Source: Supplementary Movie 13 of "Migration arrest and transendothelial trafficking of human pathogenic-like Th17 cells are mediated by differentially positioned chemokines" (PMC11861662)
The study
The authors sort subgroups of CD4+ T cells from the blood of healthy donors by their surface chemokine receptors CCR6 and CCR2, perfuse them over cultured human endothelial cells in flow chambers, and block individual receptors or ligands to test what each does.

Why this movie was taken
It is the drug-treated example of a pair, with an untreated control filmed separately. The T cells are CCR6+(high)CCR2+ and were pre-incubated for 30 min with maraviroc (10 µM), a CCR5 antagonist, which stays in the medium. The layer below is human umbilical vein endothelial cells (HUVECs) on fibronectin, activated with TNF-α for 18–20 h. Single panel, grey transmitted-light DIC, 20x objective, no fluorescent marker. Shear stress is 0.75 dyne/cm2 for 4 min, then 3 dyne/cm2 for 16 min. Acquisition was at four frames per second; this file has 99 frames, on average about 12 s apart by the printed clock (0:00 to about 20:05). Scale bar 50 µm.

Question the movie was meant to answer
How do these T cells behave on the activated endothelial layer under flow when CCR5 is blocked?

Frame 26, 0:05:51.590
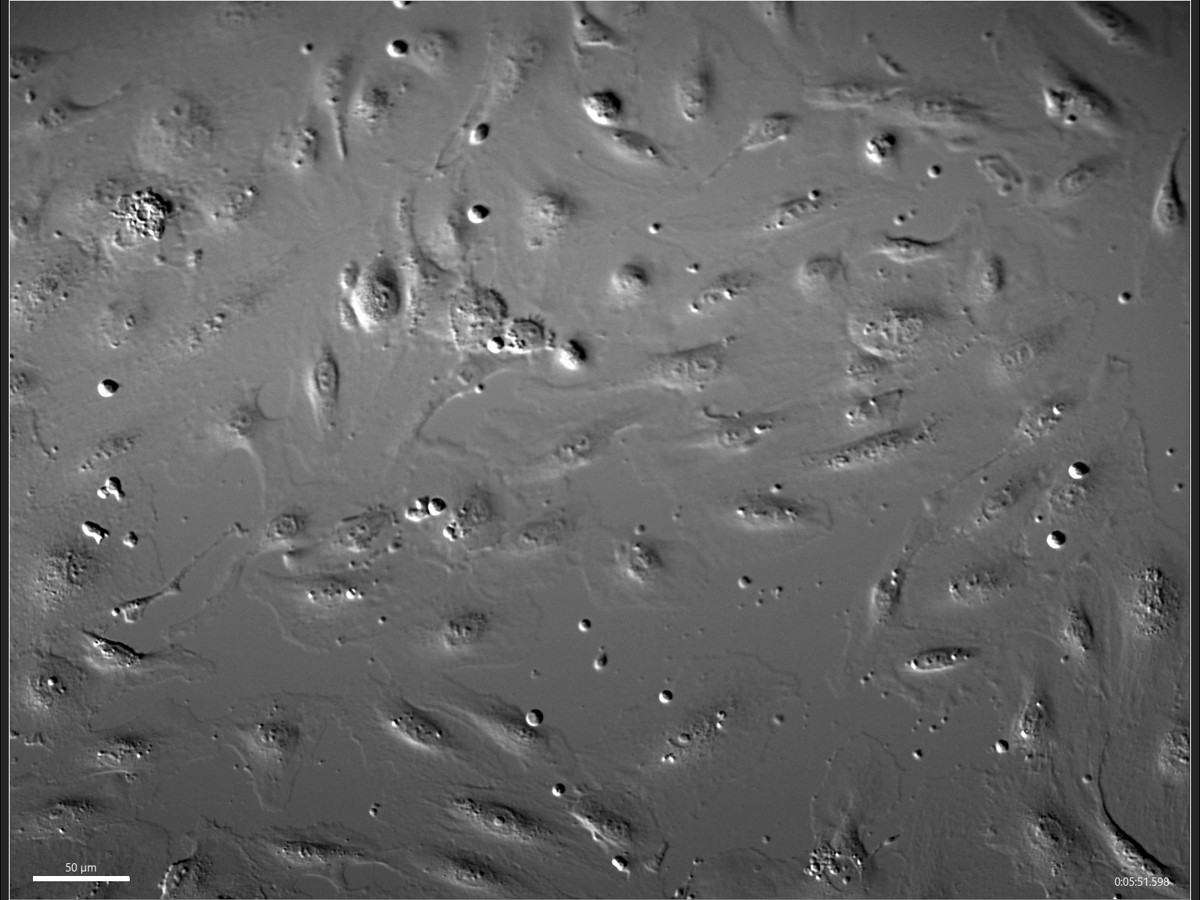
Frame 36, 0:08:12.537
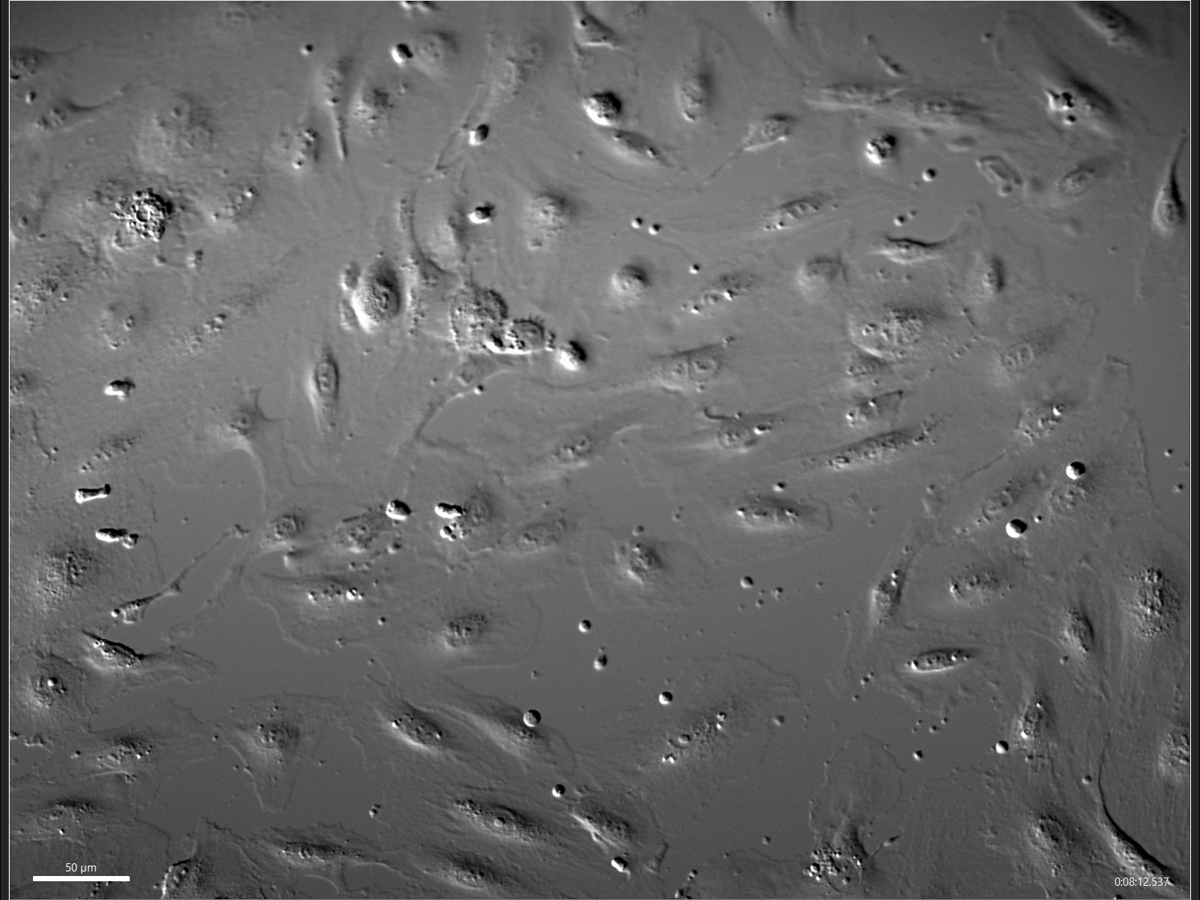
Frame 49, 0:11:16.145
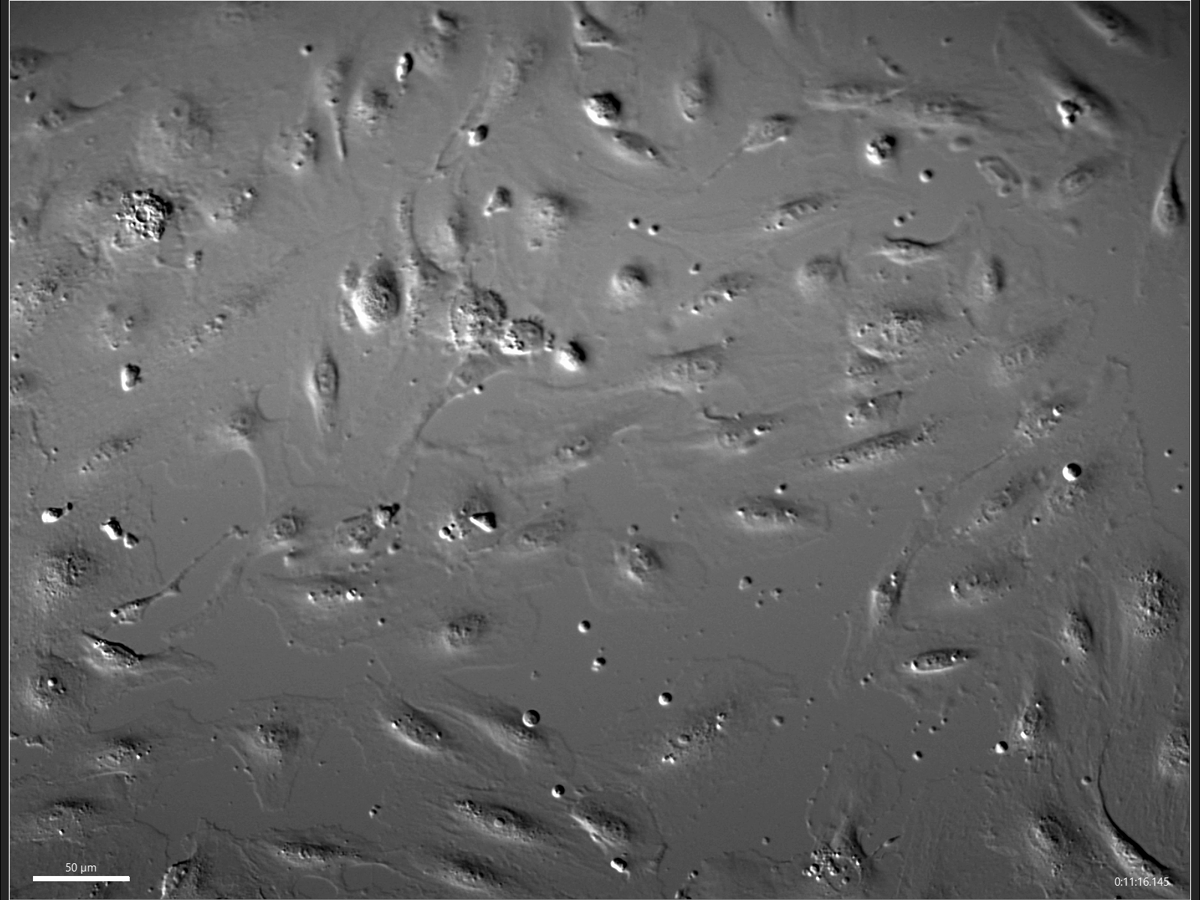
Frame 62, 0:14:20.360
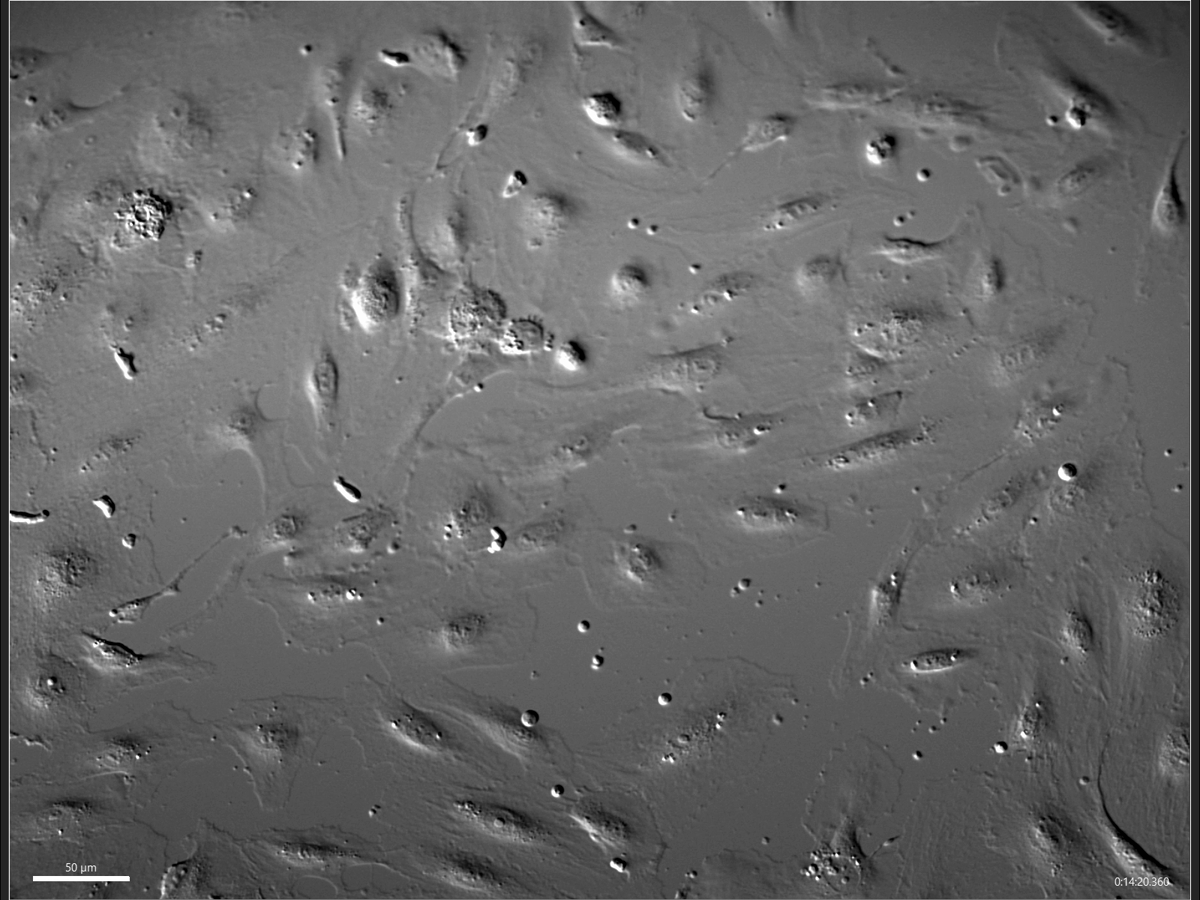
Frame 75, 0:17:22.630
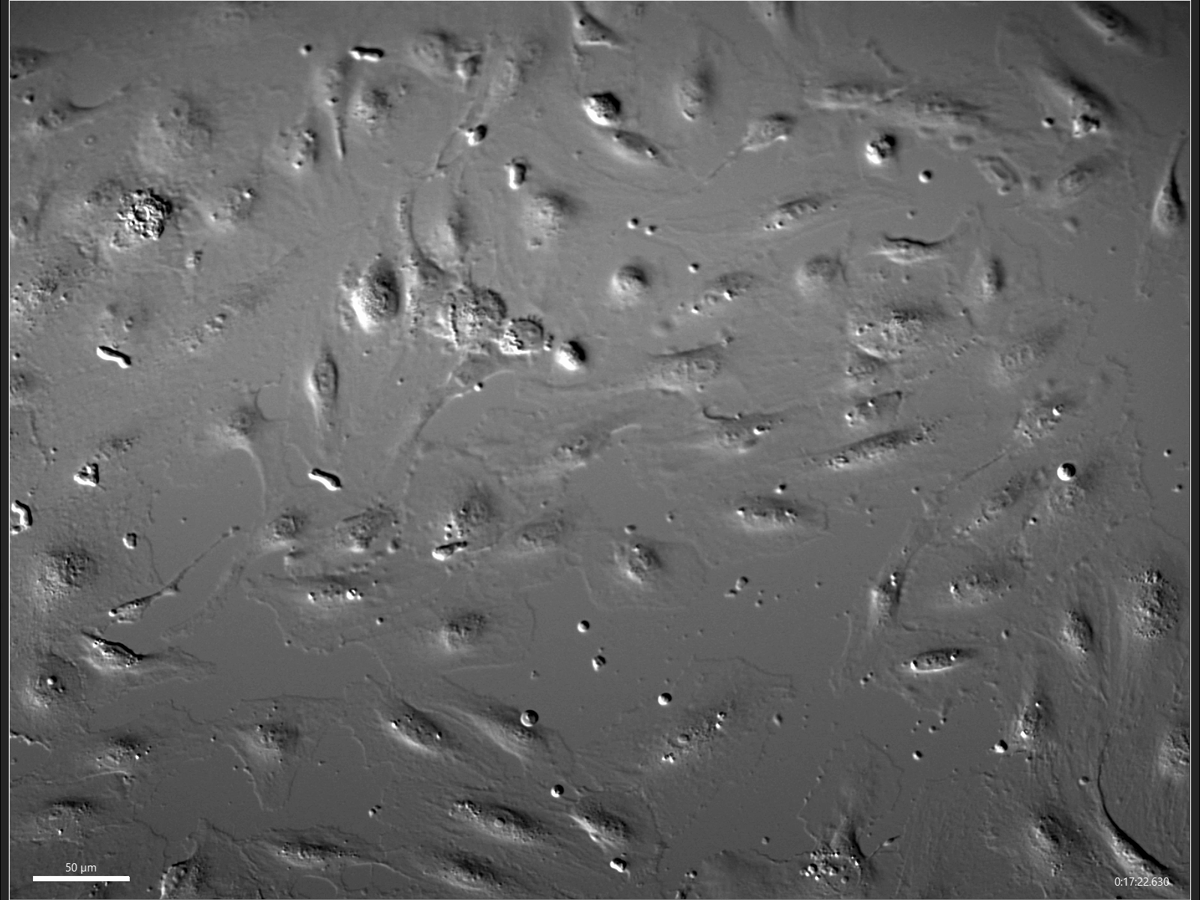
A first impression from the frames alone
A T cell goes flat, travels about 20 µm upstream in that state, then regains full relief. Seen: the round arrested cell loses its raised body from about 8 min. It stays broad and low, with a patchy or sharp edge, until about 14 min while shifting roughly 20 µm, largely upstream, and by frames 65-68 it is again a compact, high-relief body. The notes scored this as failed probing on the spot, but a stationary probe should not travel that far. Inference: it may be a stable flat, fan-like crawling mode on top of the HUVEC, or a partial or complete entry under the endothelial margin followed by re-emergence (reverse transmigration). Known: reverse transmigration has been described for leukocytes. The sharp edge favours the surface reading, but DIC cannot decide.

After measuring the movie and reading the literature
Arrested T cell flattens, crawls, then becomes raised
One arrested T cell flattened for several minutes while moving obliquely against the flow and then became raised again; the images cannot show whether it stayed on top of the vessel-lining layer or partly slipped beneath it.

The deciding test, the position of the T-cell membrane relative to the endothelium, cannot be run on these DIC movies, and two proxies that I tried did not decide it.

What is seen: a T cell arrests near the upper middle of the field at about four minutes, puts out protrusions upstream from about seven minutes and spreads. By frames 46-50 its contrast has fallen from 90 to 51 and its area has grown from 117 to 197 µm²; by frames 65-69 contrast is 78 and area 152 µm². A separate fixed-disk measure gives 0.69 of the start at the minimum and up to 1.05 afterwards. The cell is followed in every frame, and clock and registration are sound. From frame 36 to 65 it moves 23.7 µm obliquely: 15.9 upstream and 17.6 across the flow. The observation is real, with 'largely upstream' overstated.

How common: of seven distinct arrested cells measured here, one drops below 0.72 of its starting contrast. Cell C looks similar and dips by mask (89, 62, 83), but only to 0.84 by disk, so I call it a weaker case. In untreated Movie 12 one cell recovers in part. In Movie 5, seven of nine usable cells dim and none returns to its starting contrast, although two reach 0.91-0.92.

What it means: published DIC with interference reflection says T cells beneath endothelium are flatter, larger, slower and lack the dark rim (PMC5810271). I first used cell A's speed and retained shadow to favour the surface. Measured on Movie 5 cells, neither separates: those cells, flattened, move at 2.2-6.0 µm/min and keep about 54-100% of their shadow, against 5.2 µm/min and 64% for cell A. What remains for the surface reading is the return of sharp edges and full contrast, which no flattened Movie 5 cell matched, and known upstream crawling of CD4+ T cells on activated HUVECs (PMC6527389). Partial entry with withdrawal, published for 11 of 40 cells, is a strong rival. Reverse transmigration is possible without positive evidence. No cause, and no effect of maraviroc, is tested.

The source paper scores transmigration by stepwise darkening; Figs 4 and 8 and the files that I searched do not describe a reversal. How the authors scored this cell is unknown. The finding is a real single example of a known kind of behaviour, of low interest, with a caution that darkening should be shown to persist before it is scored.

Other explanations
Partial entry under an endothelial margin with withdrawal, about 32%. For: patchy low relief and concentric lines in frames 46-52, overlap in contrast, shadow and speed with Movie 5 flattened cells, published retraction of subendothelial pseudopods (11 of 40, PMC5810271). Against: no junction is resolved here; the whole body moves 24 µm.
Complete entry and re-emergence, about 10%. For: flat then raised; proxy tests do not exclude it. Against: no exit point and no abrupt jump in relief.
Entry and staying beneath, thickening later, about 9%. For: two Movie 5 cells rise to 0.91-0.92 while looking soft-edged. Against: cell A regains sharp edges and 0.96-1.05 of its contrast.
Artefact or cell swap, about 1%: against it, checks.
Maraviroc effect: untestable with one field per condition; not claimed.

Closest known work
Nearest: PMC5810271 (opened). DIC plus IRM of T cells above and below endothelium; below, flat, larger, slower and without dark rims; 11 of 40 cells withdrew pseudopods to the apical side. Same: flattening and possible withdrawal. Differs: IRM located the cells; here position is unknown.
PMC6527389 (opened): human CD4+ T cells spread, crawl upstream and transmigrate on TNF-activated HUVECs under flow. Same cells, layer and direction; no flat-then-raised cycle in the part read.
PMC5869018 (opened): same group's assay on MAIT cells, also TEM by stepwise darkening; CCR5 block prolonged crawling-to-TEM. No reversal in the passages read.
Left as new: only this one unlocated example in CCR6+CCR2+ cells. The search covered titles and abstracts only.

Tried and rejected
Speed and dark shadow as markers of surface position: rejected after a check, where they failed to separate cell A from flattened Movie 5 cells. Automated dip search: many tracks are debris or lost cells; used only to pick sites for inspection. A check area values for frames 32-43 merged an endothelial feature; replaced by a check. Checks did not finish within the time limit; replaced by checks. In a check one Movie 5 seed (r0) hopped to a neighbour and was dropped. BMS22 control: unreliable focus.

